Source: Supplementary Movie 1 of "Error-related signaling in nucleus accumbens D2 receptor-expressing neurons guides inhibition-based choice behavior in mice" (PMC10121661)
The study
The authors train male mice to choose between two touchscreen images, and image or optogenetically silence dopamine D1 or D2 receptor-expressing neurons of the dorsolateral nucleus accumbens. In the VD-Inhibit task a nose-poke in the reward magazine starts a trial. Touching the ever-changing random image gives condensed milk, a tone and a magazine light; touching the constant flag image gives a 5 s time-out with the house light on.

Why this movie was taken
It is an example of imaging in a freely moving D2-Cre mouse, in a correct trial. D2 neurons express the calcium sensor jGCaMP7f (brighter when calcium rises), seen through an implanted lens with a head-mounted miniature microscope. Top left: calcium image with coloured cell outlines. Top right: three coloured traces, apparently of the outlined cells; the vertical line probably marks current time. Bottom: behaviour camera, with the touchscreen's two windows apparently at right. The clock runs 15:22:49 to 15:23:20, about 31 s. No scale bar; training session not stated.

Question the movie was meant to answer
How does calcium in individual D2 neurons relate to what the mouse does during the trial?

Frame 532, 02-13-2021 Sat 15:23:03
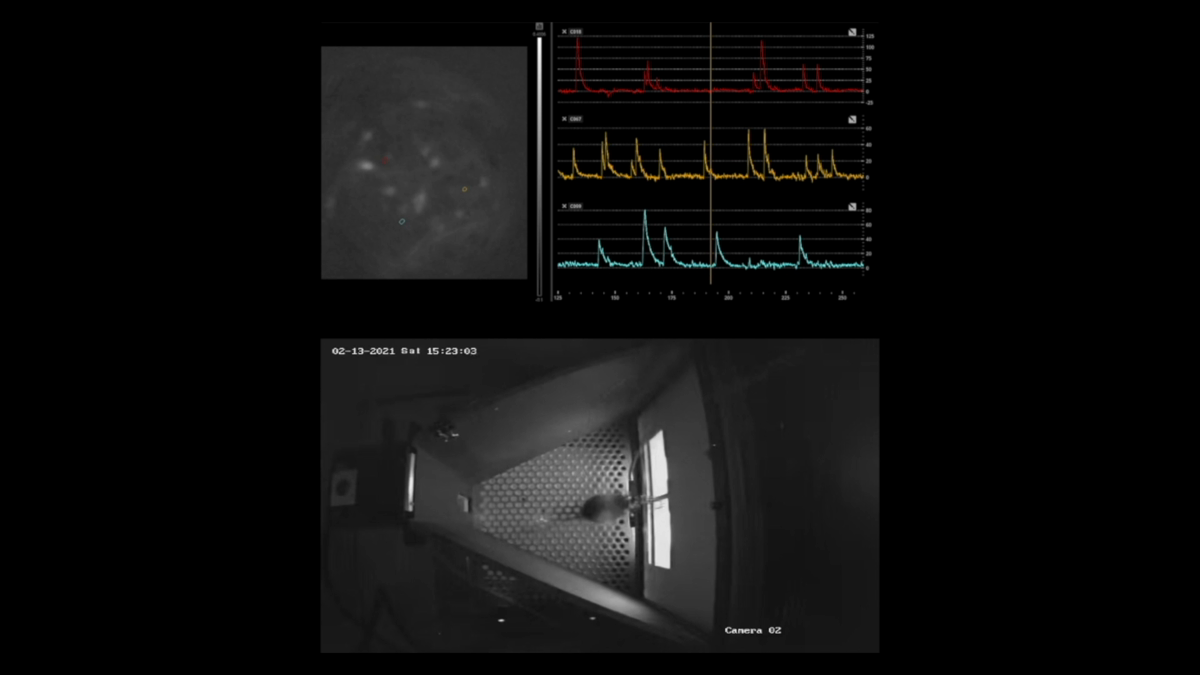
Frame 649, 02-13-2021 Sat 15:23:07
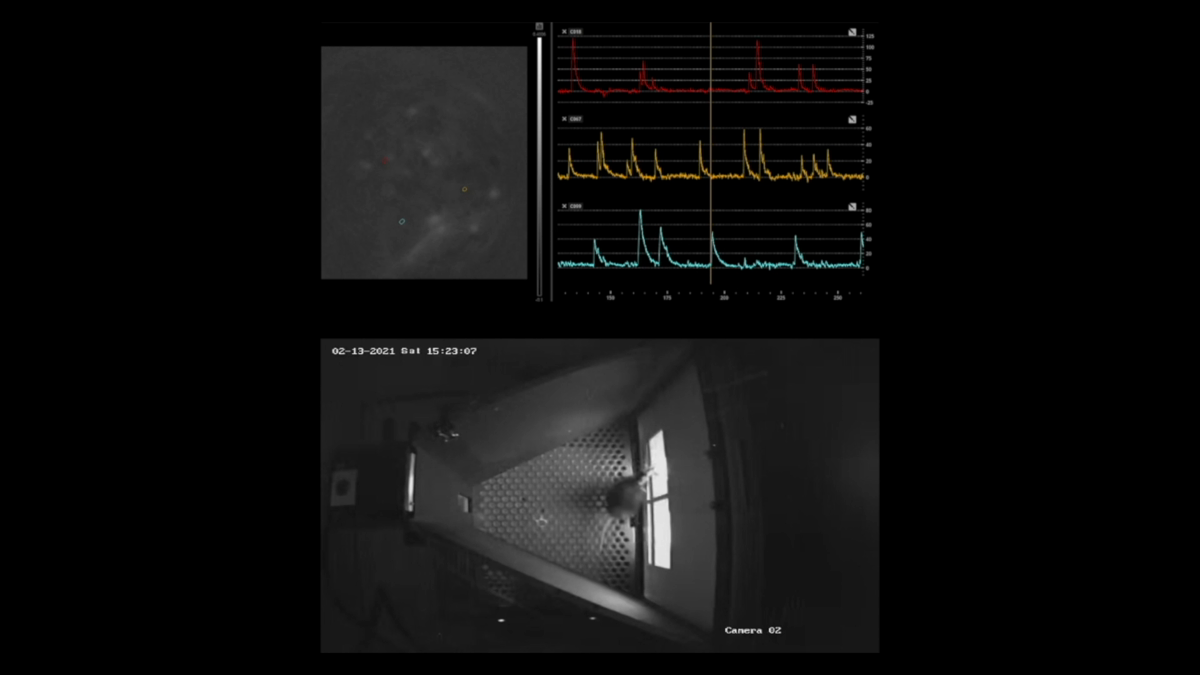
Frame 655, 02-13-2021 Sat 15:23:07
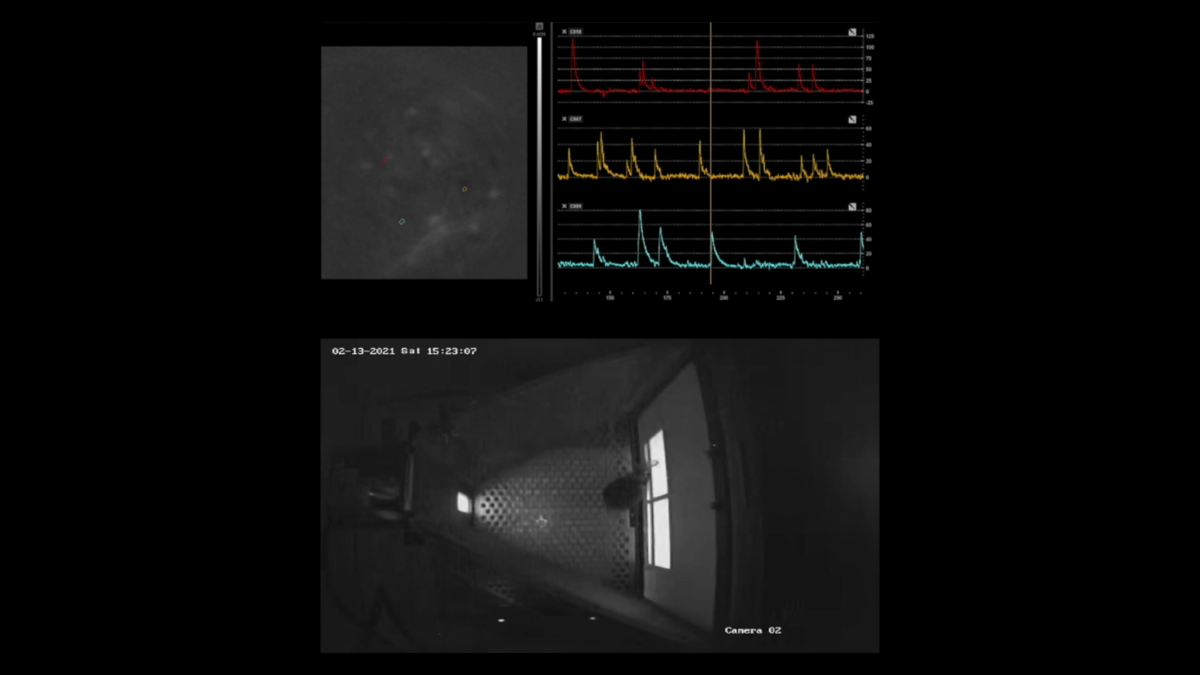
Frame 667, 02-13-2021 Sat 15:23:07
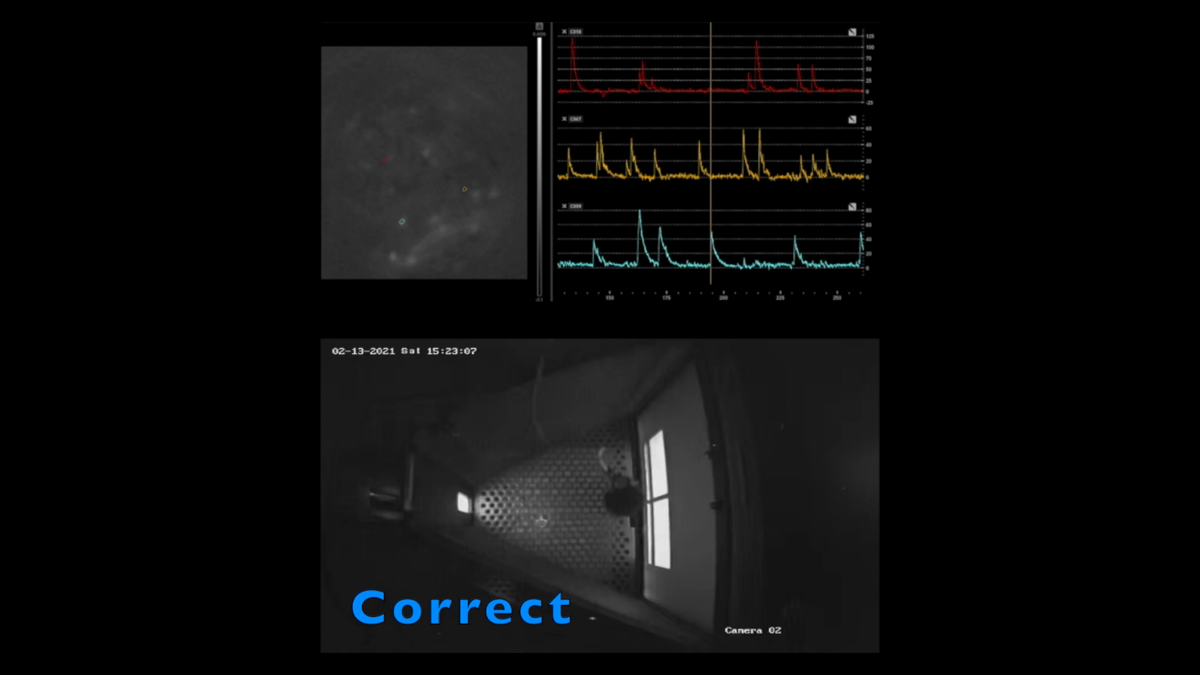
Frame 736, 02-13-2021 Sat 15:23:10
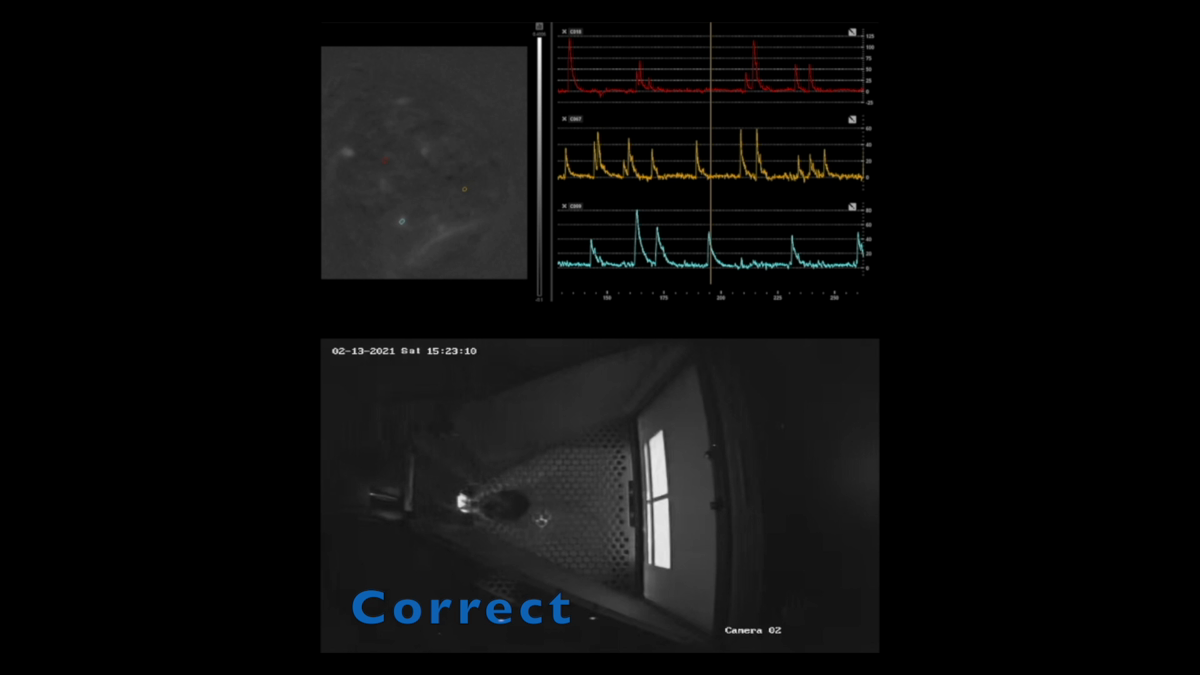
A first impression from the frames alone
D2 cells light up as the mouse leaves one image for the other, possibly a rejection signal. Seen: the head reaches one window (about frame 577), swings away along the screen (603-630) and reaches the other by 649. Several discrete cells brighten within about a tenth of a second as it swings away, before any outcome. Inference: the second window's touch was labelled correct, so the window left first probably held the constant, unrewarded flag. The burst would then accompany withholding a wrong touch, which this task is meant to probe. Turning, viewing the second image and a small focus shift are alternatives.

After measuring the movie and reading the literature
Three D2 cells fire at one window switch
As a mouse turned from one touchscreen window to the other, three of about 72 bright spots lit up together once, but the film cannot show that this was a signal to reject a picture, because it is one event and the brain and camera panels are not reliably synchronised.

What failed comes first. The rejection reading needs readable images, repeated departures and reliable timing. The images are saturated, there is one switch per movie, and timing failed: the plot axis places the two movies about 38 s apart, the camera clock about 42.6 s. At least one calcium panel is displaced by about 5 s. A motion-based check did not show which.

The observation itself is sound. Three cells of about 72 active ROIs brighten once, at frames 597-615 of the correct trial. Two reach about 39 grey levels above background in about 0.3 s; the third is slower and reaches about 27. Quiet noise is 0.6-1.4. Vessel displacement averages half a pixel or less, and a later focus change leaves the cells bright. In the same displayed frames the head swings away from the lower window, reaching the upper one by 649. Only two of the three pass the strict automatic threshold, and other clusters of three or more occur in this trial.

Movie 2 shows the same field of view less than a minute later. The mouse again goes low and then swings high, and the touch is an error. By the task rule the picture it left should then be the rewarded one. As displayed, none of the three cells starts a new event at that swing; lower-right had fired about a second earlier and was still decaying. The population changes do not match. Lower-right and right later fire after the error more strongly than here. Taken at face value this counts against a fixed three-cell rejection group and against a purely motor cause, while leaving room for a 'bad option' signal. The 5 s mismatch means that none of these comparisons is safe.

What is seen: three real transients and two similar head paths. What is untested: cause, picture identity and true latency. I favour sparse cue-period activity tied to no identifiable variable (about 70%) and give rejection 8%.

The source paper averages activity around initiation and response. It plots D2 cells that rise before correct responses and others that rise after errors, with single-trial examples in S4 and history effects in S7. It does not align to window departures in what I read, and silencing D2 cells during Cue had no effect. The nearest opened papers are PMC3438732, on reward representations around reorientation, citing earlier ventral striatal work, and PMC13426436, on indirect-pathway activity during withholding in the tail of the striatum. What would be new is single accumbens D2 cells at a departure, suggested here once.

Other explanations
1. Flag-rejection signal (about 8%). For: by the task rule, upper touch correct means lower was the flag; as displayed, right and mid are silent when the mouse leaves the inferred random image in movie 2; right and lower-right fire after the error. Against: 1 event; lower-right fires in movie 2 before that departure; synchrony failed; silencing D2 cells in the Cue period did not affect performance.
2. Head turn or movement (about 12%). For: onset at the swing. Against, as displayed: no new event in the three cells at the left turn at 709-717 of movie 1 or at 651-671 in movie 2. Both depend on sync.
3. Seeing or valuing the second image, or correct-trial pre-response activity like D2 Type I (about 9%). For: Type I peaks near a correct response. Against: this burst peaks about 1.6 s before the touch (displayed) and is decaying by then; two of the cells fire strongly in the error trial, unlike Type I.
4. Focus or motion artefact (<1%): checks.
Timing caveat: a motion-to-motion cross-correlation does not settle which movie is displaced. In movie 1 it is a flat plateau (0.68 at zero lag, up to 0.76 within 2 s). In movie 2 it prefers a lag of about 7 s (0.70 versus 0.45 at zero), but in the direction opposite to the one implied by the axis if movie 1 is correct. A 5 s shift would move movie 2's events to different behaviours.

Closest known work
Opened:
- PMC10121661 (source): same cells and task; pre-response and post-error D2 activity. Differs: no alignment to window departures.
- PMC3438732 (keyword passages): rats turning back and forth before choosing. Orbitofrontal reward representations rise after each reorientation, and it states that van der Meer and Redish 2009 found ventral striatal reward representations peaking before the turn. Same moment and, through that citation, same region; differs in species, unidentified cells, and reward rather than rejection. Nearest for the behaviour. I did not open the 2009 paper.
- PMC13426436 (keyword passages): indirect-pathway neurons in the tail of the striatum stay active during correct withholding to a no-go sound; silencing raises errors. Same withholding idea; different striatal region, auditory task, photometry. Nearest for the mechanism.
Search abstracts only: PMC10435545, PMC9203051.
Left as new: single accumbens D2 cells at departure from one image, which this film suggests once and cannot establish. Eight searches found no such report.

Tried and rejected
- Focus or motion artefact: rejected. Vessel motion estimate failed at 411-441 and is not used there.
- Population match between the two switches: negative; best match elsewhere in movie 2 is r 0.61 at 622, mostly one cell.
- Generic left turn as sole cause: disfavoured as displayed, sync-dependent.
- 'Within a tenth of a second': rejected as a biological latency, because synchrony fails between movies.
- My first estimate of the mismatch (about 6 s, by eye) was remeasured at about 5 s.
- Half-speed calcium playback: the axis runs at half rate, but both movies and the between-movie gap agree roughly with that factor, so a mislabelled axis after twofold downsampling is more likely (inference).
- Motion cross-correlation as an independent sync test: inconclusive.
- Reading the window images: impossible.

